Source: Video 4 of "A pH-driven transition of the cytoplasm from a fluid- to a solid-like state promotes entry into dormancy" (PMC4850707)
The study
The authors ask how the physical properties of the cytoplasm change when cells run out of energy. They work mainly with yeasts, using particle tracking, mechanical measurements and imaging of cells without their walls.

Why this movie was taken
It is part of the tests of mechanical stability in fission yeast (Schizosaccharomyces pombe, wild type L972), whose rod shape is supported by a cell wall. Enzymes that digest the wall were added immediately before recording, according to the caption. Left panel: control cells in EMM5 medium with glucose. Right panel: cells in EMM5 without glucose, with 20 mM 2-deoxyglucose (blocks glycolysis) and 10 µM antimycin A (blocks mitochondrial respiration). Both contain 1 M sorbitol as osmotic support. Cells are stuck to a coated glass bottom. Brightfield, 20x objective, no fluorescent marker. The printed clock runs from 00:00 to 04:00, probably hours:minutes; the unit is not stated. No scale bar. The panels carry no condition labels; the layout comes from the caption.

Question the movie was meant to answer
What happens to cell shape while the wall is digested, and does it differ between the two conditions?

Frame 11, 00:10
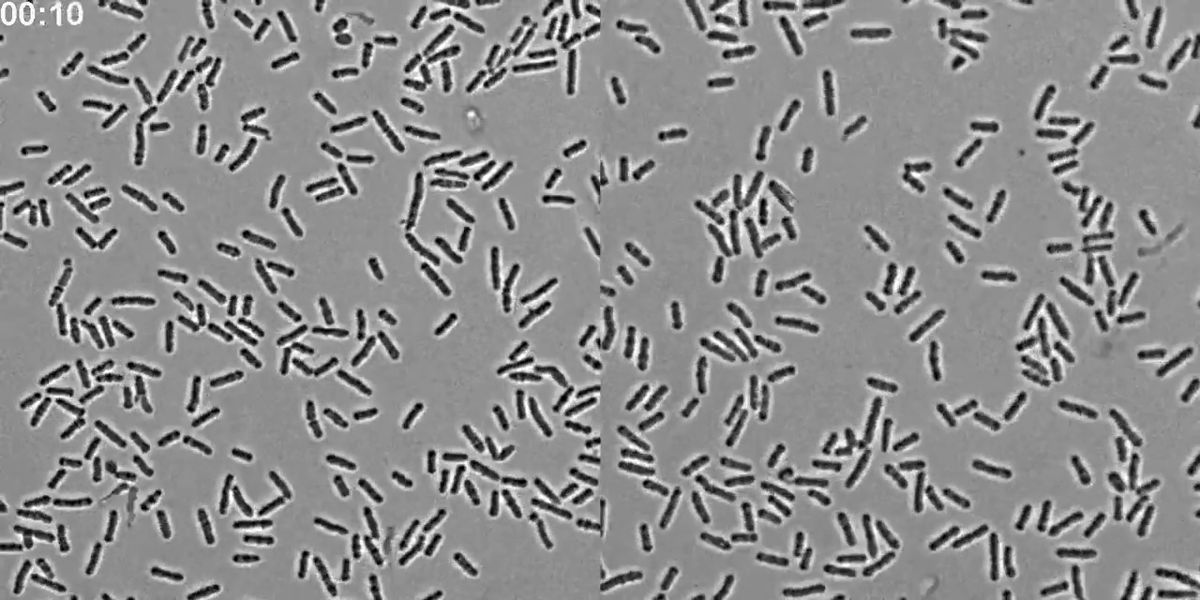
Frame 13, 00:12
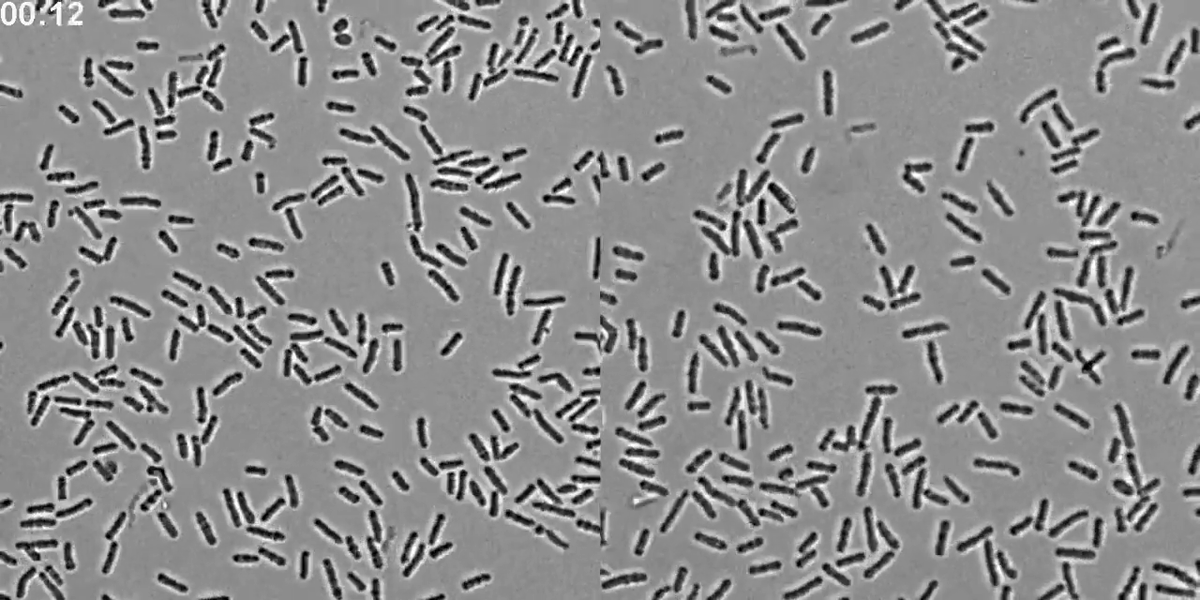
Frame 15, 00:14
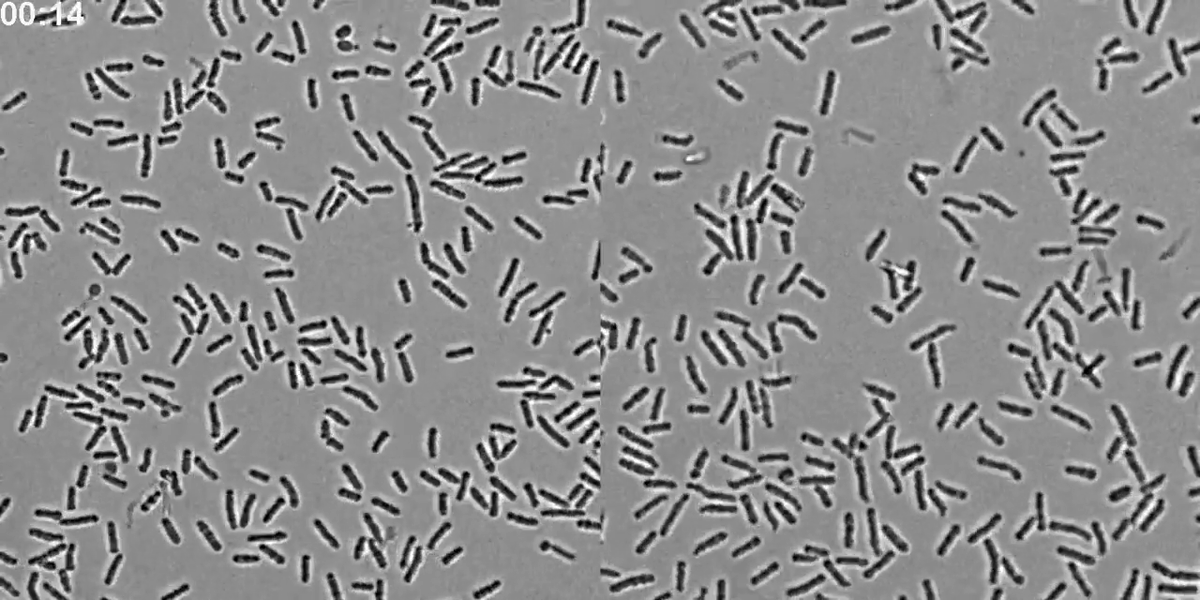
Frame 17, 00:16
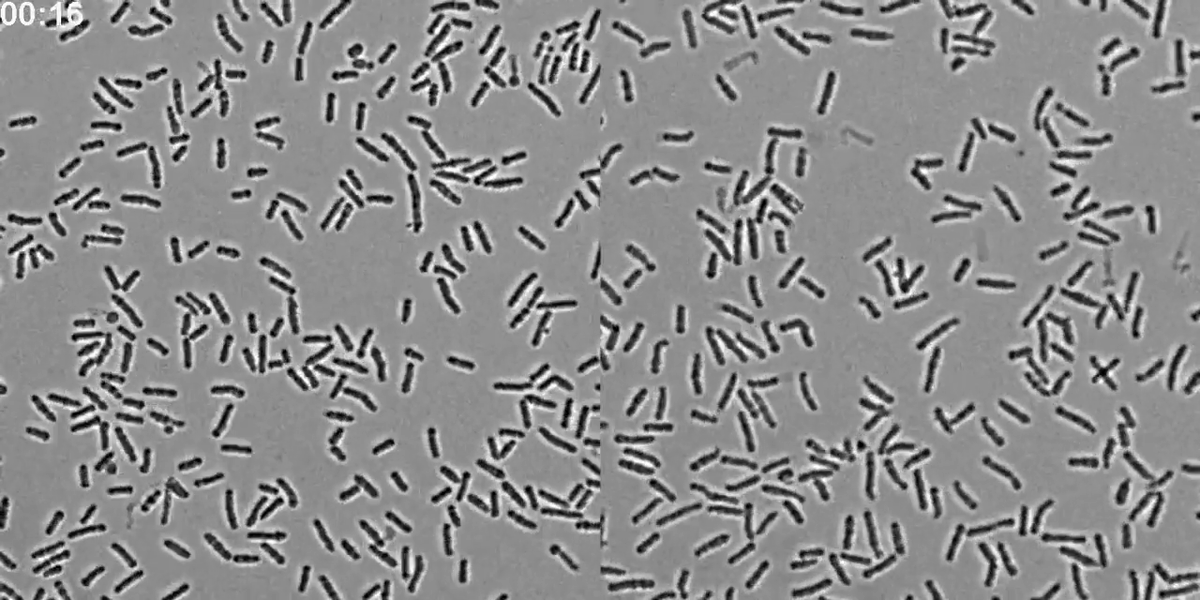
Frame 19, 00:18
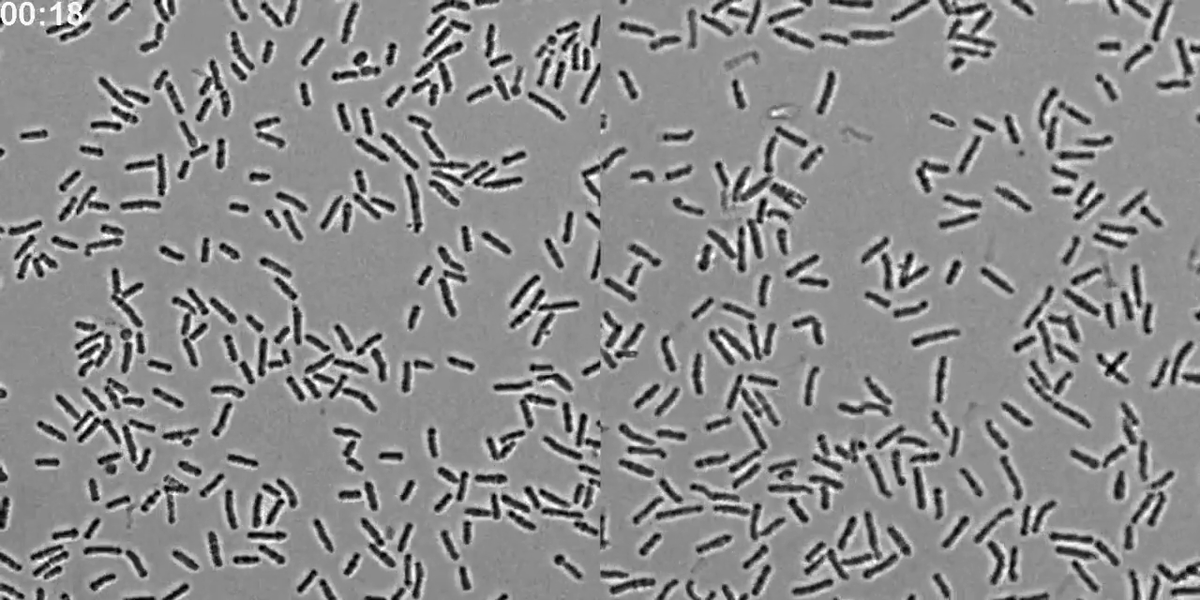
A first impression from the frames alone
Lengthening at nearly constant projected area implies that the starved bodies lose volume. Seen, from the earlier measurements: many starved rods become longer and narrower while projected area hardly changes. Geometry: a rod's area scales as width times length but its volume as width squared times length. At constant area, a narrower rod therefore has less volume, by roughly the same fraction as the width loss. The earlier reading of simple redistribution is thus incomplete. Inference: the naked body may be a more compact rod because it left its wall layer behind, lost water, or left some contents in the sheath. Water loss would concentrate the cytoplasm and could help make it solid-like. The apparent brightfield width also includes the wall and diffraction fringes, so the size of the effect is uncertain.

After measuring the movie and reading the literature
Escaping starved rods stretch without extra volume loss
In one movie, 45 of 102 tracked starved fission yeast cells (3 of 176 fed cells) abruptly became longer, typically by about 12%, and thinner as their walls were digested, but they did not lose more calculated volume than starved or fed cells that did not lengthen.

What cannot be tested comes first. There is no membrane marker, z-stack, time-resolved wall stain or no-enzyme control, so true volume and water content are out of reach; 'volume' below is nominal, from brightfield outlines.

When the wall is digested, fed fission yeast round up, whereas starved cells stay rods. The first reader saw starved rods lengthen and slim at constant projected area and inferred volume loss. The shape change is real, but the inference does not survive the controls.

Abrupt lengthening occurred in 45 of 102 eligible starved tracks and 3 of 176 fed tracks. Between frames 11 and 21, starved rods (n=20) became 6% longer and about 9% narrower, and lost about 9% of nominal volume. Fed cells (n=28), which did not lengthen, also lost about 9%. The starved-to-fed volume ratio is 1.00 (0.94-1.05) and the length ratio 1.06 (1.015-1.105).

Within the starved panel, the 23 cells that lengthened lost no more volume (median -4%) than the 20 that did not (-7%); 54 fed cells lost 8%. At the jump itself, 41 of 45 cells became thinner and 38 gained area, by a median of about 5%; volume changed by -2% (-4.6% to +0.1%). That drop is probably real (p=0.024), and 12 of 45 cells lost more than 5%, so volume is nearly, not exactly, constant. Slow thinning afterwards cancels the area gain, which produces the impression of constant area. The estimator is credible: across rod-to-sphere rounding in 95 fed cells it returns a volume ratio of 1.004.

What is seen: lengthening is largely confined to starved cells, and apparent volume loss is shared. What is inferred: the shared thinning is mostly loss of the wall layer; osmotic change as walls soften remains possible. These data disfavour more than about 6% extra loss linked to lengthening; less is allowed. A few cells probably leak or lyse.

In Video 6, 4 of 8 tracked starved cells lengthened by more than 5% and all 8 thinned, although an earlier, coarser tracking found no median lengthening. Video 5 is unusable for width.

The paper reports retained rods and bodies leaving the sheath without shape change; its roundness plot drifts slightly towards elongation, and its enzyme-activity figure does not address dimensions. Heimlicher et al. measured large dehydration of such cells by sorbitol itself. Volume loss in this system is therefore known, but this lengthening is not evidence of it. At most, stretching of the supposedly solid body at exit is new; it needs a membrane marker to confirm.

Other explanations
A. Starvation-specific water loss at the jump (first reader). For: nominal volume falls about 9% in starved rods and the jump shows about -2%. Against: fed cells fall as much, and lengthened cells lose no more than unlengthened ones. About 12%, and only as a small effect. 
B. Contents left in the sheath or leaked. For: sheaths and faded bodies are visible; 4 of 45 events lose more than 10% at the jump and one Video 6 cell loses 21%. Against: not the typical cell; median darkness unchanged. Plausible for a minority of cells; about 5% as the general explanation. 
C. Length inflated by an attached empty sheath. For: true during exit; 27 of 45 tracks end too early to test persistence well. Against: same at a stricter threshold, and 13 of 15 cells followed 4-6 frames stay more than 5% longer. About 10%. 
D. Focus or threshold artefact. Against for lengthening: 3 of 176 fed tracks; flat before digestion. Remains a live concern for the shared thinning. About 3% for lengthening. 
E. Shared thinning is osmotic, as walls soften, rather than wall loss. Not separable here; about 30% as the main cause of the shared thinning.

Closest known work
Nearest: PMC6857596, Heimlicher et al. 2019 (passages read). Same: fission yeast, the same drug depletion, bodies leaving the wall, and length, width and approximate volume measured. It finds that 1.2 M sorbitol alone removes about 38.6% of volume in 2 h-depleted cells, that this dehydration matters for rod preservation, and that deeply starved (not drug-depleted) bodies slip out as solid cylinders. Differs: its dimensions compare cells before and after sorbitol, not through exit. Left as new, at most: per-cell stretching at exit without extra volume loss. 
PMC4811765 (passages read), Joyner et al. 2016: about 15% volume loss in glucose-starved budding yeast; starved fission yeast stay rod-shaped without walls. No exit measurement in the passages read. 
PMC10274794 (passages read): fission yeast protoplasts act as ideal osmometers; no starved cells in the passages read. 
PMC3240611 (abstract opening only): wall removal gives round spheroplasts.

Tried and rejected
Against or inconclusive: (a) a small volume drop at the jump, p=0.024, and 12 of 45 events losing more than 5%. (b) Volume after the jump drifts down: 11 of 15 cells followed 4-6 frames are more than 5% below baseline, to about -0.10 at +6 frames, n=11. (c) Starved width falls more than fed width (ratio 0.946), as lengthening requires. (d) In fed cells volume correlates positively with length (slope 1.96), probably segmentation noise, so slopes are supporting evidence only. (e) Events were selected for large length jumps, which biases step size upward. (f) Straight-axis slicing is imperfect for bent rods. 
Rejected: late shrinkage of naked starved rods (frames 62 to 232, n=18, volume x0.85) as evidence of water loss, because 4 unrounded rods in the fed panel shrank too (x0.83 over frames 90 to 232; x0.90 over 120 to 232). Fed spheres gave threshold-dependent values, x1.02 to x0.41, as their contrast fell. Population medians in Video 6 were dropped because accepted objects changed; a check printed nothing and was rerun as a check.

